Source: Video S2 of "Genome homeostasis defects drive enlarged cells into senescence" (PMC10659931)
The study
The authors hold cultured human cells in G1 with the Cdk4/6 inhibitor palbociclib for about a week, either letting them grow large or limiting their growth, then wash out the drug and follow them.

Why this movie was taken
It shows size-constrained hTERT-RPE1 cells transfected with a non-targeting control siRNA, for comparison with enlarged cells and with p53 knockdown. In the FUCCI experiments growth was limited by contact inhibition (dense seeding); cells were then re-seeded in palbociclib for a day before release. FUCCI reporters: mCherry-Cdt1(30–120), magenta, marks G1 nuclei; mAG1-geminin(1–110), green, accumulates once cells have entered the cycle (S/G2). Fluorescence is overlaid on brightfield, single panel, 20x objective. Imaging began right after washout, with frames every 5–6 min; these experiments were imaged for 48 h. No clock or scale bar is visible.

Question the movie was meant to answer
After release from the arrest, do size-constrained cells re-enter the cell cycle, when, and what happens to them afterwards?

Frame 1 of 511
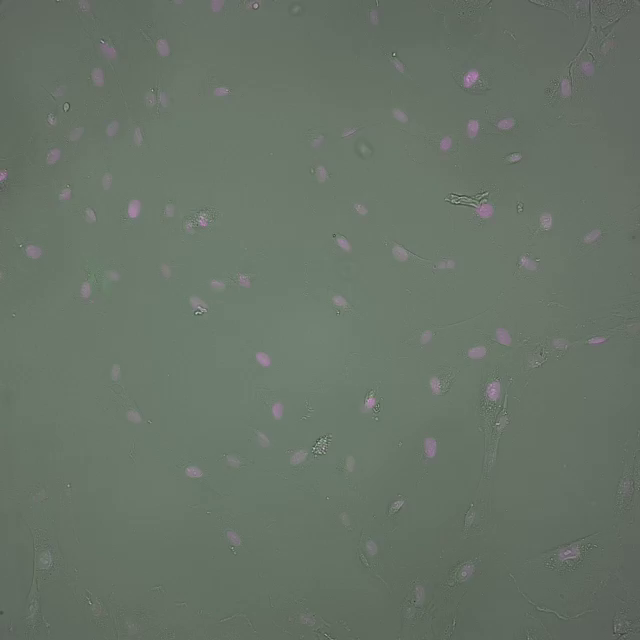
These are hTERT-RPE1 cells, a non-transformed human epithelial line, caught just as a long G1 arrest is lifted. Palbociclib blocks cyclin D–Cdk4/6, so Rb stays under-phosphorylated and holds E2F genes off. APC/C-Cdh1 remains active and destroys the geminin reporter, while the Cdt1 reporter escapes SCF-Skp2 and builds up in the nucleus. After washout, Cdk4/6 and then Cdk2 should inactivate Rb and Cdh1, so nuclei should lose Cdt1 signal and gain geminin as they commit to S phase. The experiment asks whether cells kept small by crowding can still make this switch. In related work, overgrown arrested cells activate p53 and p21 and often fail to proliferate; the control siRNA leaves p53 available here.

The population is now in a uniform G1-like state. Nearly all visible nuclei carry Cdt1 reporter, none is convincingly geminin-positive, and no cell is clearly rounded for mitosis; the one diffuse patch of geminin-channel signal is not nuclear. Cdt1 brightness varies widely between cells, probably because reporter expression differs, so faint nuclei need not have left G1. The cells are flat, spread and well separated after re-seeding, so contact inhibition should no longer restrain most of them, leaving room to divide.

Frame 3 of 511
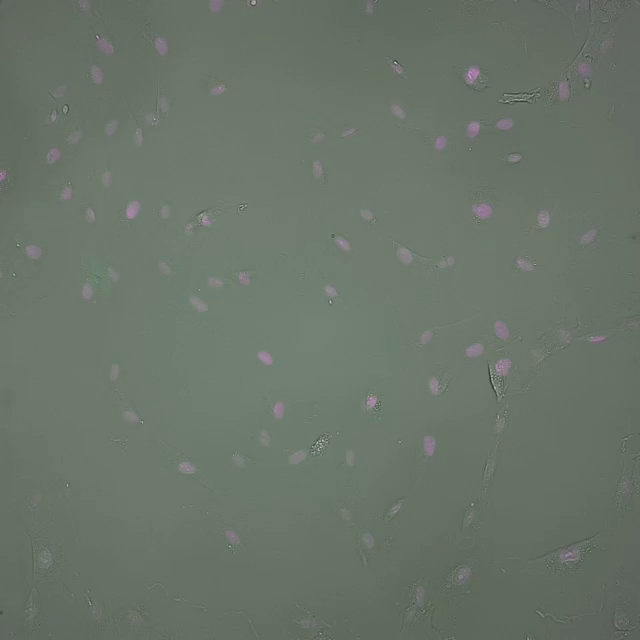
The cells remain in the G1-like state about ten minutes after washout: the same nuclei carry the Cdt1 reporter, and none has gained clear nuclear geminin. This fits the biology, because losing palbociclib frees Cdk4/6 quickly, but Rb phosphorylation, E2F-driven cyclin E and A synthesis and Cdh1 inactivation usually take hours. Whether the switch has started upstream cannot be read from these reporters.

The cells are already motile, though. Several nuclei shift independently of their neighbours, so the long arrest has not stopped migration. In one cell in the line of elongated cells, the spread cytoplasm suddenly narrows and thickens behind the nucleus, while the nucleus moves away from the adjacent cell. Its rear adhesions probably gave way and actomyosin tension pulled the body forward, although a local contraction without net migration is also possible. Its nucleus stays Cdt1-positive and the cell is not round, which argues against mitotic entry.

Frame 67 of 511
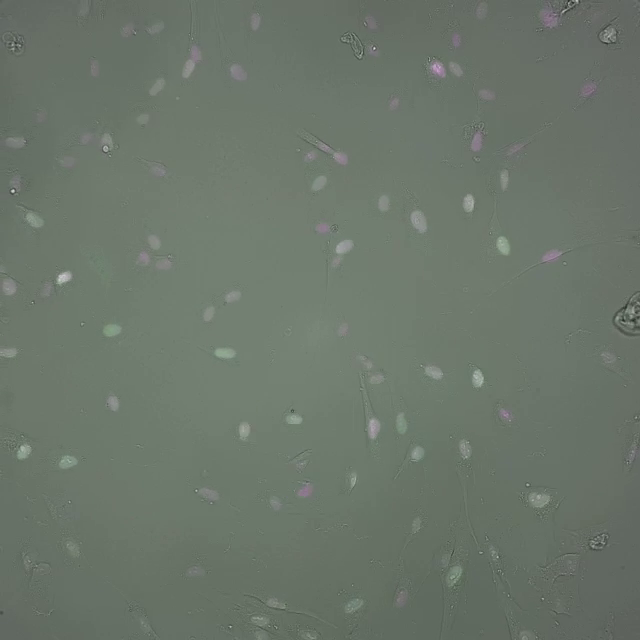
Many of these cells are now leaving the G1-like state and switching off APC/C-Cdh1, roughly six hours after washout. Their nuclei gain the geminin reporter gradually: a few already show mixed signal by about three to four hours, and many more do so over the next two hours. Freed Cdk4/6 has probably let Rb release E2F, with rising Emi1 and cyclin E/A–Cdk2 then inactivating Cdh1 so that geminin survives.

Most converting nuclei carry both reporters, while a few are now mainly geminin-positive. This fits entry into S phase: Cdt1 reporter stored during the long arrest should clear only as SCF-Skp2 degrades it, so geminin can rise before Cdt1 is gone.

The response is staggered. Other nuclei remain Cdt1-dominant, perhaps because Cdk2 activity or p21 levels differ between cells; they may be late rather than permanently arrested. The cells keep migrating and stay mostly spread, and no division is evident.

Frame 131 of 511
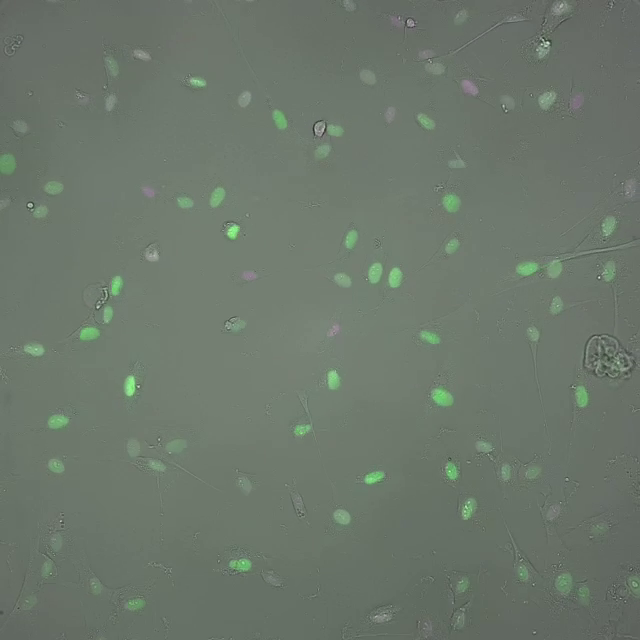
Most of the cells have now completed the G1-to-S switch, about twelve hours after washout. Nuclei that carried both reporters became geminin-dominant, mainly between about seven and ten hours, and have brightened since. Losing stored Cdt1 reporter while gaining geminin fits S-phase SCF-Skp2 activity with APC/C-Cdh1 held off, probably by Emi1 and Cdk2. Continuing geminin accumulation suggests progress through S, and perhaps into G2 in the brightest cells, although reporter level alone cannot separate the phases. So a week-long arrest has not prevented most of these size-constrained cells from re-entering the cycle.

A minority remain Cdt1-dominant. One has a small, pinched nucleus that keeps its Cdt1 signal throughout this interval; nuclear damage with p21 holding Cdk2 down is one guess, but it may simply be late. A few cells have become compact or rounded, including a strongly geminin-positive one, which could be approaching mitosis or merely retracting. No convincing division is visible yet, as expected if most are still replicating DNA.

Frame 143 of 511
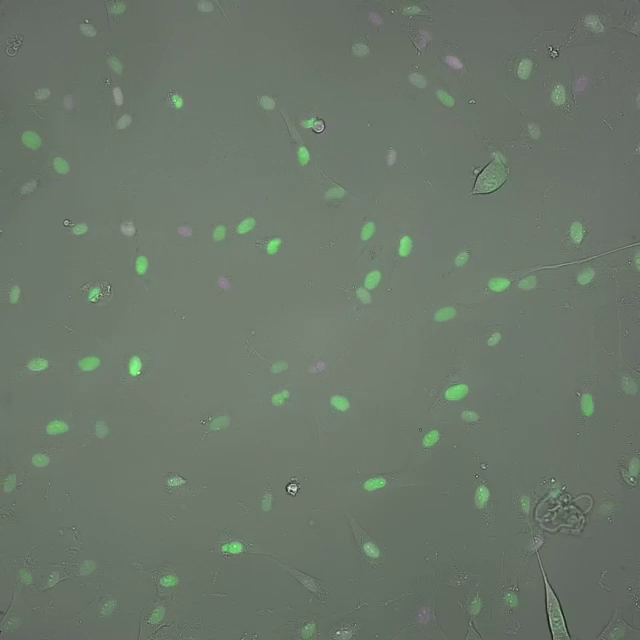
The first cell in this movie now appears to enter mitosis, roughly 13 hours after washout. A geminin-positive cell kept its reporter confined to the nucleus while it migrated; at the end of the interval the reporter fills a thickened, diamond-shaped cell body and no nuclear boundary is visible. That fits nuclear envelope breakdown, driven by cyclin B–Cdk1, as the cell pulls in its edges. Nuclear rupture is less likely, since the whole cell changes shape at once. Geminin persists, as expected before APC/C destroys it at anaphase. A spindle-shaped cell near the lower cell aggregate also has diffuse geminin signal and no clear nucleus, and may be entering mitosis too.

Most other cells remain geminin-positive and interphase. The compact geminin-bright cell noted earlier has spread again with an intact nucleus, so it was retracting. An elongated, nearly reporter-negative cell draws in to a small refractile sphere within about two frames; without any geminin this is unlikely to be mitosis, but temporary retraction, detachment and death cannot yet be told apart. The pinched nucleus stays Cdt1-positive.

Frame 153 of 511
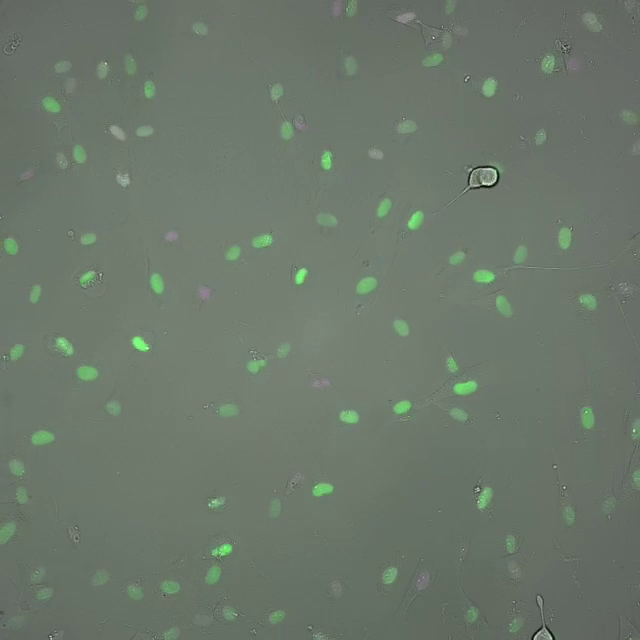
The mitotic candidate has rounded up and may be dividing about 14 hours after washout, an hour after its nuclear boundary disappeared. It draws in its edges steadily, leaving one trailing tether, while diffuse geminin persists. It then turns compact and refractile with an apparent internal partition, and most of its geminin signal seems to fade. Together these changes fit APC/C activation, geminin destruction and early cytokinesis, although refractility could hide weak fluorescence and two daughters are not yet resolved. In other RPE1 work mitosis takes about 50 minutes (PMC12316910), so this one would be only slightly slow; death is still possible.

The second candidate contracts into a bulb at the field edge, so its fate is unclear.

The nearly reporter-negative cell that had shrunk into a sphere flattens and elongates again, so its contraction was temporary.

Most other cells stay migratory, geminin-positive and in interphase, presumably still in S or G2. The pinched Cdt1-positive nucleus still has not switched.

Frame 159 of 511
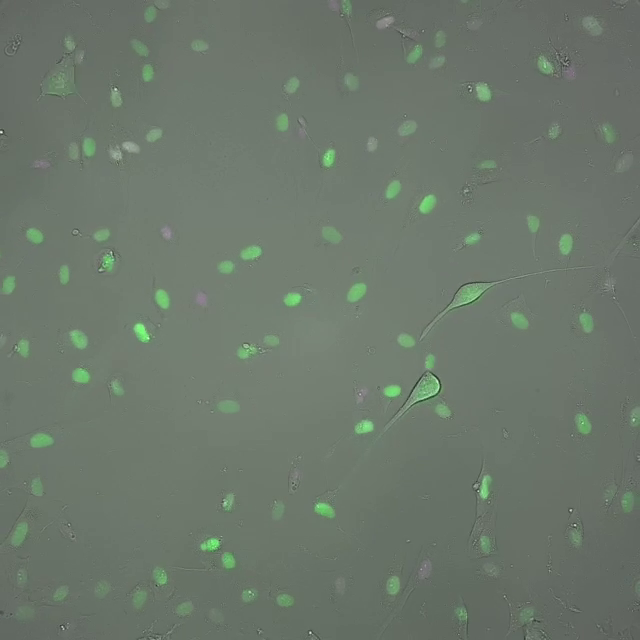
Size-constrained cells are now finishing the cycle as well as entering it, about 14–15 hours after washout. The first mitotic cell probably divided: its refractile body separated into two, one elongating while the other stayed round, and both then flattened within about 20 minutes. Neither shows clear geminin or Cdt1 reporter. That fits geminin destruction by APC/C and newborn G1 cells that have not yet rebuilt the Cdt1 reporter. The faint, granular remains make later tracking difficult, so death of one body is not excluded.

Three more geminin-bright cells enter mitosis almost together. In each, the nuclear reporter spreads through the cell within about one or two frames, as expected when cyclin B–Cdk1 breaks down the nuclear envelope. Two then thicken and pull in their edges while keeping long tethers; the third, toward the upper left, has only just lost its boundary and is still flat. The order is not fixed: two of the cells lose the nuclear boundary while flat, but the teardrop-shaped one begins to draw in its body a frame or two before its nucleus gives way. The cell at the lower edge re-flattens, so its fate remains unclear. The pinched Cdt1-positive nucleus still lags.

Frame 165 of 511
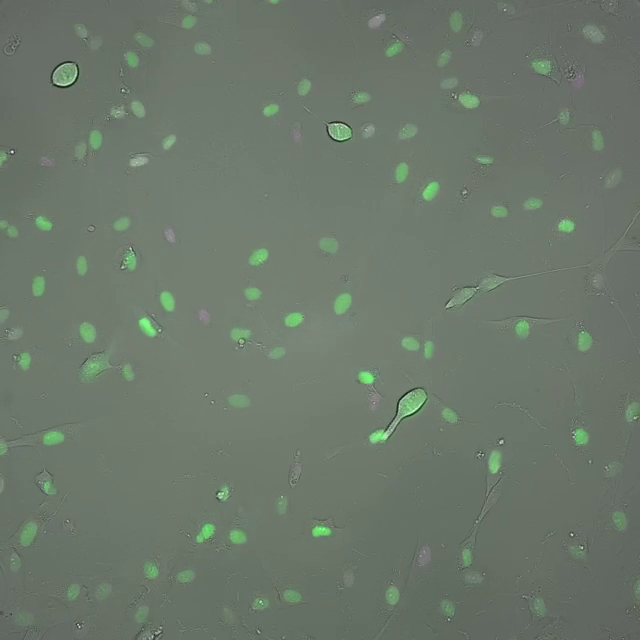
The size-constrained cells now show their clearest division, about 15 hours after washout. The mitotic cell held by two long tethers stays spindle-shaped, then pinches into two joined bodies within about one frame and separates further as its geminin signal dims. This fits APC/C destroying geminin at anaphase and an actomyosin ring driving cytokinesis. It never became a sphere; the daughters lie along the tether axis, probably because adhesions left at the cell's ends oriented the spindle.

More cells are entering mitosis. The flat upper-left cell rounds up within about 20–25 minutes. A geminin-bright cell in the upper middle loses its nuclear boundary and rounds within about three frames, and a cell on the left has just released its reporter into the cytoplasm. Pale bands inside the rounded cells could be aligned chromosomes.

The teardrop-shaped cell quickly shortens its tether but keeps diffuse geminin and has not divided, so it probably remains before anaphase. A few Cdt1-positive nuclei still lag.

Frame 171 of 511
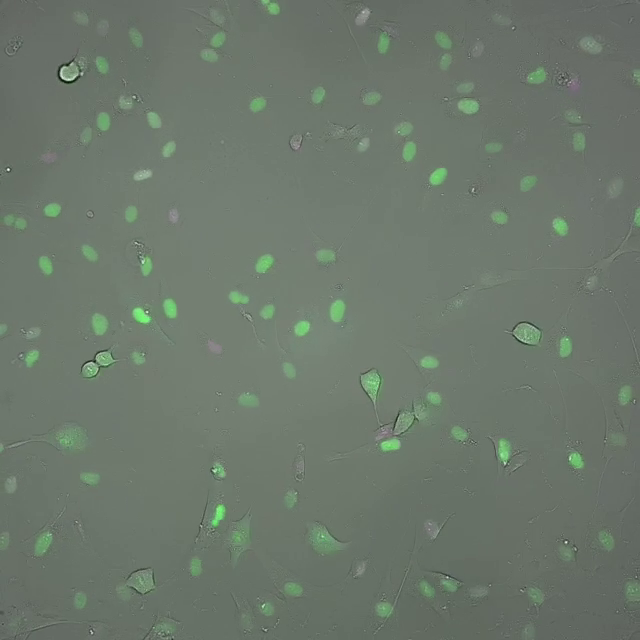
The size-constrained cells now enter a wave of mitosis, about 15–16 hours after washout, and four already rounded or tethered cells complete division. The upper-middle cell splits first. The teardrop cell and the upper-left cell follow about 15 minutes later, and the left-hand cell divides last, roughly half an hour after its envelope broke down. The two slower cells took about an hour, so the spindle checkpoint was probably satisfied without a prolonged arrest. The upper-middle cell split within a frame of showing pale bands, which supports reading them as aligned chromosomes.

Most daughters respread within 10–20 minutes and lose their diffuse geminin, as expected when APC/C stays active into G1, and adhesions reform. The daughters of the long-tethered cell are already flat, with pale nuclei.

At least five more cells release nuclear geminin into the cytoplasm, including one above the teardrop cell and one to its right that rounds within about two frames. This clustering probably reflects the shared G1 start. A few Cdt1-positive nuclei still have not switched.

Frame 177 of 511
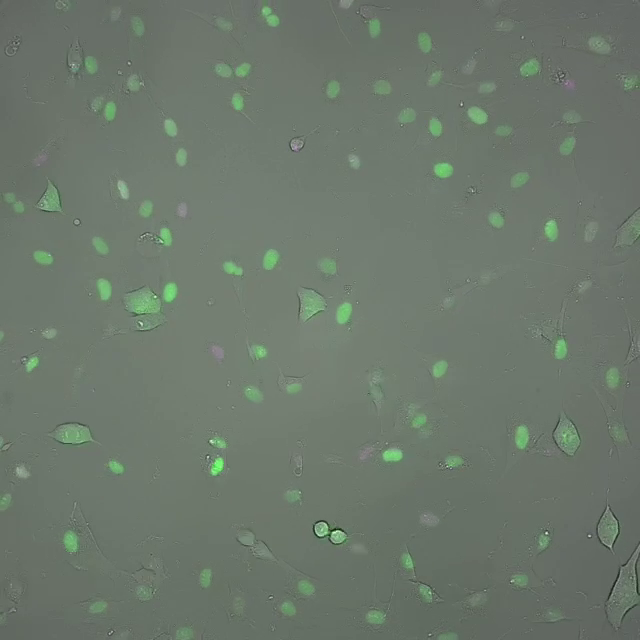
The size-constrained cells continue their wave of mitosis about 16–17 hours after washout, and at least five complete division. The lower-left and right-hand cells split first, then the cell above the former teardrop cell, then the two lower-central cells. These last two round and cleave within roughly half an hour, so their spindle checkpoints are satisfied promptly. Most daughters flatten within two or three frames as their geminin fades, consistent with APC/C-driven mitotic exit and renewed adhesion.

The broad left-hand cell shows one pale internal band that seems to become two parallel bands while geminin is still diffuse. This probably shows sister chromosomes separating in early anaphase, before the reporter is fully cleared.

At least six further cells release nuclear geminin and become angular as they pull in their edges. The very bright nucleus at left does so only now, after many dimmer cells, so reporter brightness does not predict mitotic timing. A few Cdt1-positive nuclei still have not switched.

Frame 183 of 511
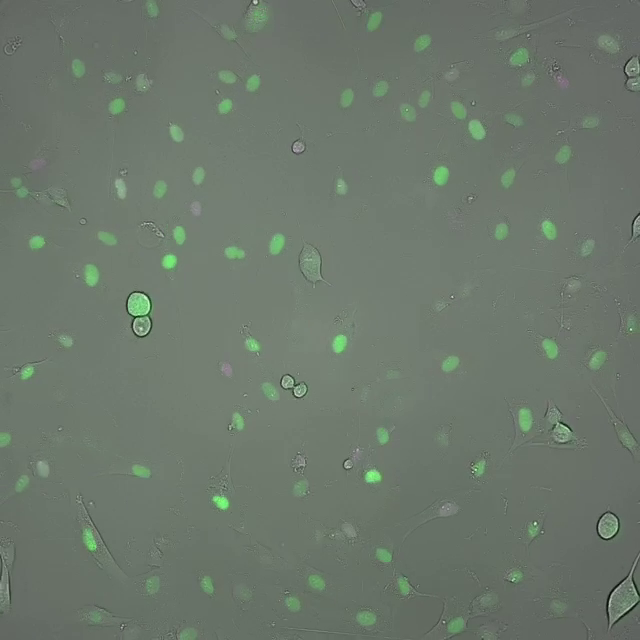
The size-constrained cells are still streaming through mitosis about 17 hours after washout, and at least six more cleave. The left-hand cell with two pale bands splits within a frame, supporting anaphase; the central angular cell splits alongside it. Their daughters flatten within two or three frames as geminin fades. One lower-central cell passes from a nearly intact geminin-positive nucleus through rounding and a pale central band to two spheres in roughly half an hour, so its spindle checkpoint was probably satisfied without much delay.

The bright left-hand cell and its dimmer neighbour now round up side by side. Both already had diffuse geminin and keep it, so they are more probably two mitotic cells than newborn sisters.

Entry also continues: a nucleus above the divided central cell loses its boundary and its cell thickens. At the top, two touching nuclei release geminin together into one large cell body, suggesting a binucleate or lobed cell. A few Cdt1-positive nuclei still lag, and one elongated cell nearby shrinks into a granular body, either dying or retracting.

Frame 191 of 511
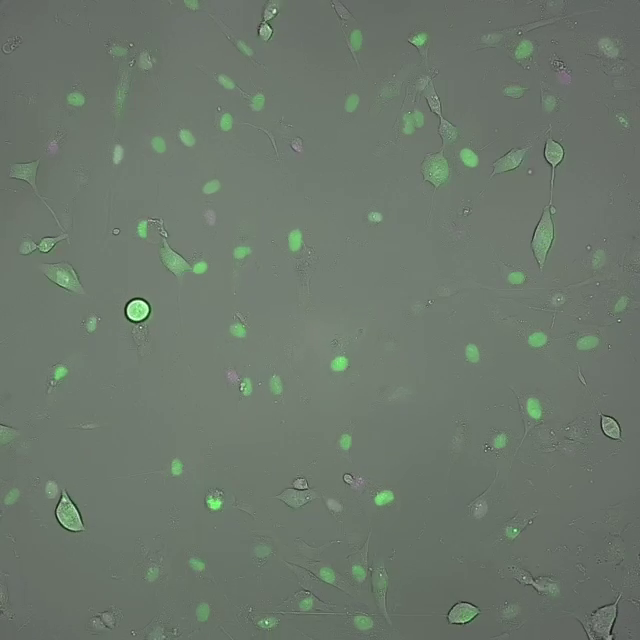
The size-constrained cells remain in their mitotic wave about 18 hours after washout. The earlier pale-banded central cell, the round right-hand cell and several others cleave and respread as their geminin fades, consistent with APC/C-driven mitotic exit. The side-by-side left-hand pair now behaves as two separate cells. The dimmer one loses its remaining geminin, becomes bean-shaped and then partitions into two bodies that flatten, so it has probably divided. The bright one stays spherical with strong, diffuse geminin for some 45 minutes, about an hour and a half after its envelope broke down, so its spindle checkpoint is probably still delaying anaphase.

The cell at the top with two touching nuclei cleaves into two visible bodies. If it was binucleate, its chromosomes probably mixed on a shared spindle, but daughter ploidy cannot be read here.

More cells release nuclear geminin, including the lower-left elongated cell, which contracts into a teardrop. One at far left goes from envelope breakdown to cleavage in about half an hour. Two tether-linked cells at upper right came from separate nuclei, so they are probably neighbours entering mitosis together, not new sisters. A few Cdt1-positive cells still lag.

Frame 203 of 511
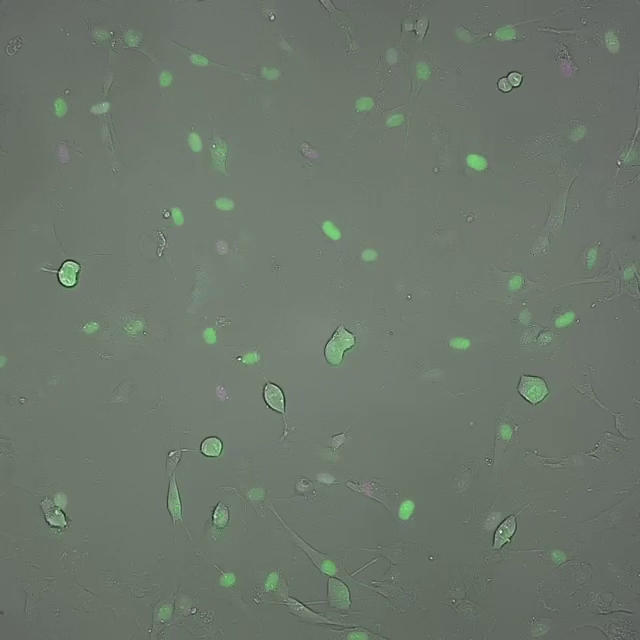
The size-constrained cells are still dividing about 19 hours after washout, and most complete mitosis quickly. Several lower-central and left-central cells go from nuclear geminin release to cleavage in roughly 25–45 minutes, so their spindle checkpoints were probably satisfied without much delay. The lower-left teardrop cell also cleaves. The lower of the two tether-linked cells divides on its own, supporting their reading as separate neighbours. Daughters usually flatten within two or three frames as geminin fades, consistent with APC/C-driven exit.

The bright spherical left-hand cell behaves differently. It stays spherical until about two hours after its envelope broke down, then flattens within about ten minutes with no visible furrow. Its total geminin signal falls by roughly 40% in that step, partly perhaps through the change of shape, and to about a third by the end, while what remains gathers into a nucleus-like patch. Falling geminin suggests that APC/C became active, so this cell probably left mitosis by slippage or with failed cytokinesis; a return to G2 should have preserved the reporter.

The bright central nucleus releases geminin and its cell contracts into an indented body, probably starting to furrow. A few Cdt1-positive nuclei still lag.

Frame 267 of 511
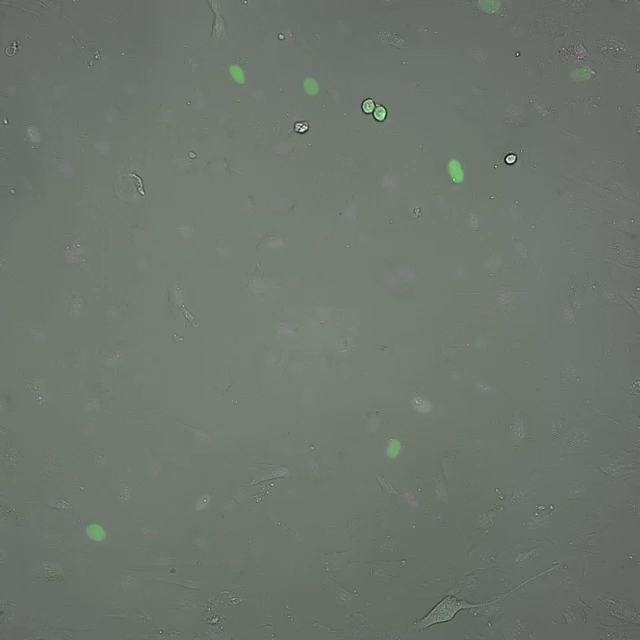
The size-constrained cells' first mitotic wave is largely spent about 25 hours after washout, and most have completed the cycle and returned to G1. More than half of it falls within this interval: about half of the peak number of geminin-positive nuclei is gone by roughly 20 hours and four-fifths by about 22.5 hours, leaving fewer than ten, and mitotic cells become rare. The field holds many pale, flat nuclei, some with faint Cdt1 reporter. They are probably newborn G1 daughters, in which APC/C-Cdh1 keeps geminin low while Cdt1 slowly rebuilds. No obvious second wave of S-phase entry has begun.

The left-hand cell that left mitosis without cleaving now forms a two-lobed or double nucleus, and its geminin fades to nothing by about 20.5 hours. It has therefore probably entered G1 as a single, tetraploid cell.

Stragglers still divide. One geminin-positive upper nucleus gives way within about an hour to two touching spheres that still carry geminin, probably just-separated daughters. One bright geminin-positive nucleus stays intact throughout these six hours, suggesting late S entry or a prolonged G2.

A lagging Cdt1-positive cell in the upper part seems to become a granular, refractile body, probably dying, although its identity is uncertain and retraction remains possible.

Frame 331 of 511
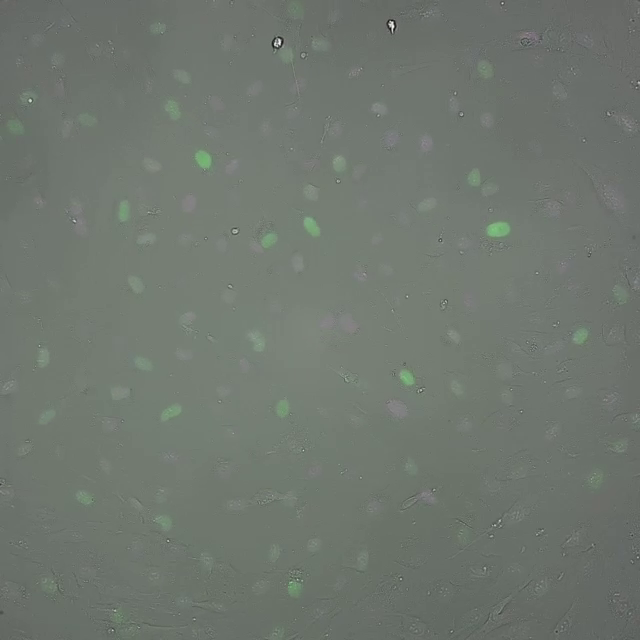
The daughters of the size-constrained cells are now starting a second cell cycle, about 31 hours after washout. Geminin is scarce outside a few stragglers until about 27 hours. It then rises gradually in many pale or faintly Cdt1-positive nuclei, and about two dozen now carry it. Most are dimmer than first-cycle nuclei, as expected soon after APC/C-Cdh1 is switched off. First divisions began at about 14 hours and were half complete only by about 20, so if the first-born daughters lead, they probably spent roughly 13 hours in G1 before rebuilding cyclin E/A–Cdk2 activity; individual lineages were not followed.

First-cycle stragglers finish. The paired spheres flatten and lose geminin, supporting newborn daughters, and several other geminin-positive cells release their nuclear reporter and then disappear from the bright population.

Two bright nuclei stay geminin-positive and intact throughout, suggesting late entry or a G2 delay without APC/C reactivation. A touching pair of nuclei stays Cdt1-positive; its reporter was barely detectable at about 19 hours and built up afterwards, so it may be a cell that returned to G1 rather than one that never left it. The refractile sphere near the brightest nucleus breaks into granules, probably a cell dying.

